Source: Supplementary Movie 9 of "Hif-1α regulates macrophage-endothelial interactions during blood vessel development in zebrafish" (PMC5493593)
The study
The authors use living zebrafish embryos to test what the hypoxia-responsive transcription factor Hif-1α does in macrophages and blood vessels during development and under hypoxic stress.

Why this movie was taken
It belongs to the part that characterises macrophages near vessels using a reporter for tnfa, a gene associated with classically activated macrophages. The embryo is wild type and was treated from 48 hours post fertilization (hpf) with DMOG, a drug that mimics hypoxia by stabilising Hifα proteins. It carries three transgenes: kdrl:mCherry (vessel endothelial cells, red), mpeg:mCherry (macrophages, also red) and tnfa:EGFPF (cells expressing tnfa, green). Vessels and macrophages share the red channel, so colour alone does not separate them; red and green overlap looks yellow. Single panel, lateral view, maximum projections of confocal stacks, starting at 54 hpf. The methods give 30 min between time points for up to about 16 h, but the interval in this file is not certain. No clock or scale bar is visible in the frames supplied.

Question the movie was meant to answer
During DMOG treatment, how do vessels and macrophages behave over time, and do macrophages near vessels carry the tnfa reporter signal or not?

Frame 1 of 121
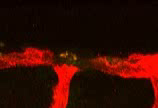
The field shows the dorsal trunk vasculature of a zebrafish embryo. Intersegmental vessels climb between the somites and, at the dorsal roof, their endothelial cells branch head- and tailward and join neighbours to form the dorsal longitudinal anastomotic vessel (DLAV). In other work, this vessel starts as a left and right pair, is lumenised by 48 hpf and then remodels into a plexus (PMC8977097); a lateral projection overlays both sides. Embryonic macrophages patrol these tissues and, in other studies, can bridge sprouting tip cells or assist repair. DMOG inhibits prolyl hydroxylases, so Hifα escapes degradation and hypoxia-response genes switch on without low oxygen; here it has acted for about 6 h.

At the start, two intersegmental vessels carry strong mCherry, but the nearer one is unevenly joined to the DLAV. On its far side, the DLAV segment dims but still reaches the flared vessel top. On the side of the brighter neighbour, a gap about as wide as the vessel holds only faint mCherry, above background. This may be an incomplete or broken anastomosis, or a very thin connection. Small specks with both mCherry and tnfa-channel signal sit above the vessel top. They could be part of a tnfa-expressing macrophage or debris, but autofluorescent pigment is equally plausible. No cell body is clearly identifiable as a macrophage yet, so movement and shape change will have to separate macrophages from endothelium.

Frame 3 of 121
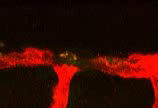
The vessels and the specks above them show no detectable change: the intersegmental vessel keeps its flared top, the far DLAV segment still reaches it, the gap toward the brighter vessel still holds only faint mCherry, and the specks carrying both mCherry and tnfa-channel signal keep their shape and place. Even fine texture in the endothelium repeats, which living endothelial cells would be unlikely to do over a real 30 min step. About 16 h at that interval would give only some 33 time points, fewer than the 121 frames here, so these frames are probably one time point held on screen.

The stillness therefore cannot show that the endothelium is stable under DMOG, nor can it settle whether the specks are pigment, debris or part of a macrophage. No cell has yet moved or changed shape in a way that would identify it as a macrophage, and the gap on the brighter vessel's side remains unexplained.

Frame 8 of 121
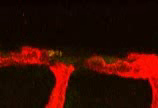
The endothelium has now changed shape, so this is a real later time point. At the open end of the DLAV, on the side of the brighter neighbouring vessel, the faint taper has become a rounded mCherry lobe with a dimmer centre. An endothelial end remodelling or inflating around a lumen would give this outline, but so would a macrophage pressed against the vessel, since both carry mCherry. The lobe shows no clear tnfa reporter signal of its own. The DLAV has not visibly bridged the gap.

The specks carrying signal in both channels have moved from above the flared vessel top to the edge of the opposite DLAV segment. The vessels drifted the same way, probably through growth or embryo movement, but the specks went farther, so they are not fixed to this endothelium. That weakens static debris and fits material inside a motile cell, whether macrophage or pigment cell. With no cell outline around them, tnfa expression remains unproven.

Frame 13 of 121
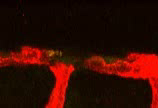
Neither the endothelium nor the specks changed over this interval. The rounded lobe at the open DLAV end, the flared intersegmental vessel top and the specks with both mCherry and tnfa-channel signal keep the same outline and place, and even the mottled endothelial texture repeats, so this is probably the same time point held on screen. The persistence of the lobe therefore cannot tell a lumen-bearing endothelial end from a macrophage resting on the vessel, and the unbridged gap cannot be read as an arrest of anastomosis under DMOG.

If every time point is held about this long, the file contains some 20 at most, or roughly 10 h if they are 30 min apart. My earlier case for a motile cell carrying the specks rests on a single step, and different specks could have appeared at the new site. No macrophage, with or without tnfa reporter signal, is identified yet.

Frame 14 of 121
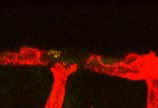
The endothelium at the top of the nearer intersegmental vessel is changing sides: it reaches toward the brighter vessel while its far contact fails. The flared end has split into a cleft Y, and one short arm points at the open DLAV end, against a slight drift of the vessel stems, so the arm probably reflects real protrusion. A macrophage hugging the vessel top could look similar, but the arm has no separate outline or tnfa reporter signal. That gap remains unbridged. On the other side, the mCherry joining the far DLAV segment to the vessel top has faded to about a third of its starting excess over background, and a small gap has opened. In svep1-mutant embryos, most DLAV gaps arise when an existing connection regresses (PMC8977097), and regression would fit here, though simple dimming is possible.

The lobe on the brighter vessel's side has loosened into an arch but stays attached to the DLAV, which favours endothelium over a roaming macrophage without proving it. Near the brighter vessel, dim pockets in the DLAV are more distinct, possibly lumens or spaces between endothelial strands, and a small dorsal point has appeared.

The specks with signal in both channels rearranged but stayed beside the far DLAV segment, giving no further support for a migrating tnfa-expressing macrophage.

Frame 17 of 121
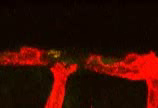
The endothelium shows no detectable change over this interval. The cleft top of the nearer intersegmental vessel, its short arm, the arch at the open DLAV end and the specks with signal in both channels all repeat down to their fine texture, so this is most likely the same time point still held on screen. The arm's failure to advance therefore says nothing about whether endothelial protrusion has stalled under DMOG, and the gap cannot be called persistent from these frames.

The held view does show a faint tnfa-channel haze in the hollow between the arch and the DLAV, and around the gap. It has no cell outline and is close to background, so it could be weak reporter signal or tissue autofluorescence. On the DLAV segment beside the specks, a raised mCherry hump with a dimmer centre could be a widened endothelial segment or a macrophage lying on the vessel; it carries no clear tnfa signal. Only a later time point can separate these.

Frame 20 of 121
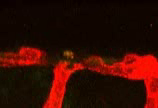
The endothelium of the nearer intersegmental vessel has exchanged one partner for the other. Its arm now spans most of the gap toward the brighter vessel, and the arm's thin tip meets, or nearly meets, the open DLAV end. The tissue barely drifted, so this is real elongation, probably an endothelial cell making a new contact. A projection can overlay cells at different depths, so neither a junction nor a lumen is shown. On its other side, the vessel has lost its short spur and the far DLAV segment has lost its dim edge, so the gap there has widened to about one vessel width with only faint mCherry left.

The arch has filled into a dome with mCherry and weak, diffuse tnfa-channel signal. A tnfa-expressing macrophage settled at the contact site would fit, but so would endothelium over the earlier haze; my reading that the arch favoured endothelium is now weaker.

The specks with signal in both channels have compacted and moved back above the vessel top, farther than any drift. This again suggests a motile carrier, possibly a macrophage or pigment cell, though no cell outline surrounds them.

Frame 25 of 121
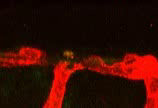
The endothelium and the cells around it show no detectable change. The arm from the nearer intersegmental vessel still meets, or nearly meets, the open DLAV end, and the gap on the vessel's other side stays open. The specks with signal in both channels also keep their shape and place. This is most likely one time point held on screen, so it cannot show whether the new contact is stable or maturing into a junction, or whether the specks' carrier has stopped moving.

The dome beside the contact keeps its outline, but its weak tnfa-channel signal looks slightly duller and patchier. Fine endothelial texture shifts at the same moment, so this is probably image compression rather than a fall in tnfa expression. A signal this close to that variation is weak support for a tnfa-expressing macrophage. If the dome is a macrophage, it should eventually detach or change shape independently of the DLAV; endothelium should stay continuous with it.

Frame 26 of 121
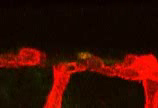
The endothelial arm from the nearer intersegmental vessel is probably consolidating its contact with the DLAV. The thin meeting point is now a broader, continuous mCherry bridge into the dome, and the vessel-top cleft has closed into a loop around a dark pocket. That pocket could be a forming lumen or a space between two endothelial strands; neither flow nor a junction is visible. The gap on the vessel's other side stays open.

The specks with signal in both channels have jumped from above the vessel top to the dome's shoulder beside this contact, while the vessels barely shifted. This further relocation, with the direction now reversed, strengthens the case for a motile carrier. A tnfa-expressing macrophage visiting the contact would fit, but no cell outline surrounds the specks, so pigment remains possible.

The dome stays attached and has lost most of its diffuse tnfa-channel signal, which weakens its reading as a tnfa-positive macrophage. Near the brighter vessel, the DLAV's dim pocket has lengthened along its axis, as an expanding lumen would.

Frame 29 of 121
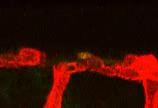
The endothelium and the cells around it show no detectable change. The bridge from the nearer intersegmental vessel to the dome, the dark pocket at its base and the specks with signal in both channels all repeat, so this is most likely one time point held on screen. It cannot show whether the new contact is stable, whether the pocket is opening as a lumen, or whether the specks' carrier has paused there.

The held view does make one macrophage candidate easier to judge. On the far side of the open gap, the hump at the end of the DLAV segment is a compact, bright-rimmed mCherry body, brighter than the vessel beneath it and without clear tnfa reporter signal. A tnfa-negative macrophage resting on the vessel would fit, but so would a blind endothelial end swollen around a lumen. Detachment or independent crawling would favour the macrophage; extension across the gap would favour endothelium.

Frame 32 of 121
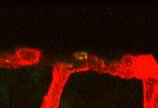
The endothelial link between the nearer intersegmental vessel and the DLAV has rearranged instead of steadily maturing. The loop at the vessel top has opened: its upper strand now ends as a short stub, while the lower strand still reaches the dome as a thin mCherry process. The enclosed pocket was therefore more likely a space between two endothelial strands than the forming lumen I considered. Retracting one branch while keeping another is common in remodelling endothelium, though the upper strand may simply have dimmed below detection. The DLAV pocket near the brighter vessel is also less distinct, weakening my suggestion of an expanding lumen.

The specks with signal in both channels have spread into a hook but remain beside the contact, moving little more than the tissue. A carrier changing shape while staying put would fit, whether macrophage or pigment cell.

Across the open gap, the hump has lengthened and its dim centre is clearer, but it has lost its faint fringe toward the gap. It remains attached and without clear tnfa signal, so endothelium and a tnfa-negative macrophage both remain possible.

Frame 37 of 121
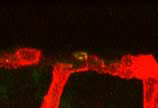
The endothelium and the cells around it show no detectable change. The thin process to the dome, the stub above it, the bright-rimmed hump across the open gap and the specks with signal in both channels all keep their outline and place, with only slight texture flicker from image compression. This is most likely one time point held on screen, so it cannot show whether the remaining strand is stable or the stub is still retracting.

The held view does bear on the specks. The reporter is a farnesylated EGFP, which should mark membranes and tend to outline a tnfa-expressing macrophage, while mCherry should show more of its body. Here both signals coincide in a small hook joined by dim haze, with no mCherry-filled body around it. That fits autofluorescent pigment or ingested material at least as well as tnfa expression, although a small, weakly labelled macrophage is not excluded.

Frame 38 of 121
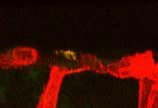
The endothelium of the nearer intersegmental vessel is pruning its spare branch and keeping the connected one. The upper stub has all but disappeared, leaving a narrower vessel top, which supports retraction over simple dimming. The lower strand has persisted through a real time step and now runs as a longer continuous process along the underside of the dome toward the DLAV. That fits a stabilising endothelial contact, although no lumen is visible. Beside the brighter vessel, the DLAV has tapered to a narrow waist, so its remodelling is not simply steady widening.

The specks with signal in both channels have moved back toward the open gap, farther than the tissue drifted, and stretched into a brighter cluster with small outliers. A motile carrier remains likely, but both signals rose together with no cell body around them, so a rise in tnfa expression cannot be inferred.

Across the gap, the hump has rounded but moved with its vessel, slightly favouring a blind endothelial end over a crawling macrophage.

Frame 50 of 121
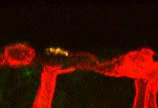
The endothelium along the DLAV is probably opening into tube-like segments, although the far gap is still unbridged. Across that gap, the hump has swollen over two successive steps into a larger ring with a clearer dark centre. It has stayed attached, and its end is slightly closer to the nearer intersegmental vessel. A blind endothelial end inflating around a lumen fits better than a crawling macrophage, but no flow is visible.

On the connected side, the DLAV waist has broadened. A pair of thin walls with a dim interior now runs into the dome, supporting an endothelial dome. The bright strand from the vessel is shorter and thicker and fades at the dome's edge, so contact remains plausible but I overstated its stabilisation.

The specks condensed into one bright clump, then spread into a chain of granules while staying nearby. This fits repacking of pigment or ingested material inside a cell; the brightening need not mean rising tnfa expression. A small tnfa-channel spot below the hump brightened without mCherry, so it is not an identifiable macrophage.

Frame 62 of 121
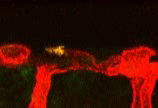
The endothelium of the nearer intersegmental vessel keeps a thin link to the DLAV but has not strengthened it. In the first of two steps, the short strand lengthened under the dome and ended in a small knob, and a short upper arm showed again above it. In the second, the strand thinned and dimmed, leaving a fine, uneven mCherry line to the DLAV waist that never falls to background. Endothelial material moving in and out of one persistent contact would fit better than loss and regrowth, but no lumen or flow is visible in it. Toward the brighter vessel, dim interiors between DLAV walls are broader, consistent with partial lumen opening.

Across the far gap, the ring flattened slightly and its lower wall thickened, yet it drifted with the vessels. That again favours a blind endothelial end over a crawling macrophage.

The granules with both signals clumped, sent a sparse trail toward the ring, then fanned out against the dome's shoulder. A cell redistributing pigment or ingested material would fit, and tnfa expression stays unproven. The tnfa-channel spot below the ring moved with the tissue and still lacks mCherry, so it gives no evidence of a macrophage.

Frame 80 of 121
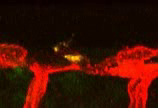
The endothelium of the nearer intersegmental vessel is strengthening its connected branch while also reaching across the far gap. Over three successive steps, the thin strand to the DLAV became a solid, tapered mCherry process that now ends under the dome, suggesting more endothelial material has moved into it. Beyond that tip the link is only mottled, so a continuous tube is not shown. On the other side, the vessel top first rose to a point, then leaned toward the ring, with faint signal nearly bridging the narrowed gap. This fits renewed protrusion, but contact is unproven.

The ring's dark centre has filled with speckled mCherry, weakening my lumen reading, though it still drifts with the vessels.

The granules with both signals condensed and moved onto the dome, against the drift, leaving a small cluster that trailed dorsally. This supports active transport by a cell that is stretching or splitting its cargo. The dome's outline has faded, so whether it is endothelium or part of that cell remains open, as does tnfa expression.

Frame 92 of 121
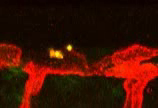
The endothelium between the nearer intersegmental vessel and the DLAV is consolidating into a continuous connection. Over two successive steps, its tapered process first thickened and lengthened under the dome, then became an almost even mCherry line reaching the DLAV waist. The dome is distinct again: a thin wall descends to that waist, with dim mCherry between it and the strand. This could be an inflating DLAV segment with the strand as its lower wall, but no flow shows it, and a flattened overlying cell remains possible. The intersegmental vessel now narrows abruptly below its top, perhaps because an endothelial cell body shifted dorsally or the lumen below partly collapsed.

Across the far gap, a short spur points beneath the ring, but joining is unproven.

The granules with both signals moved back toward that gap, beyond tissue drift, and condensed into a paired clump and one round spot. Their shuttling fits repacked cargo in a motile cell; without a cell body, tnfa expression remains unproven. A tiny mCherry ring beside the brighter vessel lacks tnfa signal and could be a cell fragment.

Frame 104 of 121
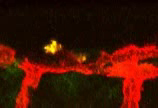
The endothelium of the nearer intersegmental vessel is extending its connected branch further along the DLAV. Over two successive steps, the strand thickened and its tip advanced toward the brighter vessel, against tissue drift. The last stretch is still mottled, with small dark pockets that could be lumens or spaces between rearranging cells, so a perfused tube is not shown. Across the far gap, the spur and ring drifted together without clearly joining. The abrupt narrowing below the vessel top has become a hooked flap, which fits an overlapping endothelial cell, or a macrophage pressed there, better than the lumen collapse I suggested.

The granules with both signals condensed into one tapered clump, then fanned into a star, while a dimmer group appeared on the dome's far shoulder and stayed. A faint mCherry line joins the two groups along the dome's roof, so that roof could belong to the cell carrying them. Pigment redistributing in a cell with processes would fit; tnfa expression remains unproven.

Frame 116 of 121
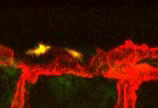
The endothelium of the nearer intersegmental vessel is probably opening into a tube while contacts on both sides of its top strengthen. Over two successive steps, the stem resolved into paired mCherry walls around a dimmer interior, which fits a lumen, though no flow is shown. The flap's lower edge climbed dorsally until only a blunt hook remained, as an overlapping endothelial cell drawn toward the vessel top would do. The branch toward the brighter vessel became a thicker, speckled band, still faint and mottled where it meets that vessel's DLAV. There, the dorsal wall put out small points that became a knob above a dimmer interior, suggesting active remodelling.

Across the far gap, the upright point on the vessel top flattened and mCherry brightened step by step until it bridged to the ring's base, as strongly as in the first frames. Renewed contact is likely, but a junction is unproven; the tnfa-channel spot lies against this bridge.

The main granule clump with both signals compacted, then flattened as it moved toward that gap. In the last step the second group moved the same way by a similar amount, several times the tissue drift, and stretched along the dome's shoulder. This shared movement along the dome's roof strengthens the case for one thin carrier cell draped over it; tnfa expression remains unproven.

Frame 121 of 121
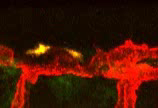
The endothelium and the granule carrier show no detectable change; only fine texture in the mCherry signal shifts, as image compression would cause. This is most likely the last time point held on screen, so it cannot show whether the nearer intersegmental vessel's walls, its DLAV branch or the far contact are stable.

The held view does bear on the granules. Where mCherry is strongest, at the brighter vessel's junction, the tnfa-channel signal is only about a seventh of the mCherry signal; in the granules it is about two thirds, so bleed-through alone is unlikely. That ratio barely changed while both signals rose roughly tenfold over the movie, as one broadly fluorescent material accumulating would give. Separate tnfa and mpeg reporters would have to rise in step. Another DMOG-treated wild type of this study, lacking the tnfa reporter, has lasting bodies in the mCherry channel above its DLAV that also brighten, while its macrophages roam. Pigment is therefore the better fit, though not proven.

Over the movie, endothelium under DMOG lost a far contact as it gained a near one, thickened the near branch and regained the far bridge, but perfusion was never shown. No macrophage, tnfa-positive or tnfa-negative, was securely identified. With no untreated embryo here, none of this can be attributed to DMOG.

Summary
Intersegmental vessels join head- and tailward at the dorsal roof to form the DLAV. Their endothelial cells extend processes, make contacts, prune spares and open lumens. At 54 hpf, after about 6 h of DMOG, the nearer vessel met the far DLAV segment through dim mCherry but was separated from the brighter vessel's segment by a gap. By frame 20 (about 1.5 h) this had reversed: an arm reached the brighter vessel's segment, while the far contact had opened into a gap. The near link then changed thickness, being weakest near frames 62 to 80, but never fell to background; it became an even line by frame 92 and a broad band by the end. A spare upper branch was lost by frame 38 and briefly showed again. The far, ring-like DLAV end swelled, came close by frame 80 and was bridged to the vessel top again by frame 116, without a proven junction. Paired walls appeared late in the nearer stem, probably a lumen, though flow was never shown. Granules with both signals shuttled above these contacts, brightened and formed two groups. The file holds 20 time points of about six frames each, so frame 62 is about 5 h and the end about 9.5 h, if steps are 30 min.

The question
This movie answers the question partly. Vessel behaviour is clear: one contact was lost as another formed, then both strengthened (frames 1, 20, 62, 92, 116), although an effect of DMOG cannot be judged without an untreated embryo. Whether macrophages near vessels carry tnfa reporter signal is not answered. The bright, mobile tnfa-channel signal lies in granules that also carry mCherry-channel signal; the ratio of the two stayed nearly constant while both rose roughly tenfold, which favours one autofluorescent material. A second, stationary tnfa-channel spot below the ring lacks clear mCherry of its own, so it is not an identifiable macrophage. DMOG raised tnfa:GFP expression in other zebrafish work (PMC6776637), so tnfa-positive macrophages would not be surprising, but none is shown. Tnfa-negative candidates, the ring and the dome, stayed with the DLAV and are more likely endothelium.

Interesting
First, the granules brightened in both channels and split into two groups that moved together over the dome. I favour a pigment cell, probably a xanthophore: these autofluoresce from about 40 hpf and are denser dorsally (PMC10997200), and they are marked as autofluorescent in this reporter line (PMC4521581). Another DMOG-treated embryo of the study, without the tnfa reporter, has similar lasting, brightening bodies in the mCherry channel above its DLAV. A macrophage holding ingested material remains possible. Non-transgenic siblings, spectral scanning and a macrophage marker in a separate colour would test it.

Second, the vessel traded its far contact for a near one and later regained the far bridge. Endothelium may test contacts before stabilising one; in svep1 mutants, most DLAV gaps follow regression of an existing connection (PMC8977097). Uneven kdrl:mCherry expression could also make a thin vessel look broken, so confidence in true reconnection is moderate. Junction labelling (VE-cadherin or ZO-1), angiography and untreated controls would separate these.

Third, diffuse tnfa-channel haze beneath the DLAV, between the vessels, more than doubled from about frame 32 to the end. It could be weak tnfa expression in somite or skin cells, but mCherry-channel haze there and tnfa-channel signal elsewhere also rose, so rising autofluorescence or background fits too. Confidence in real expression is low. Reporter-negative siblings and tnfa in situ hybridisation, with and without DMOG, would test it.

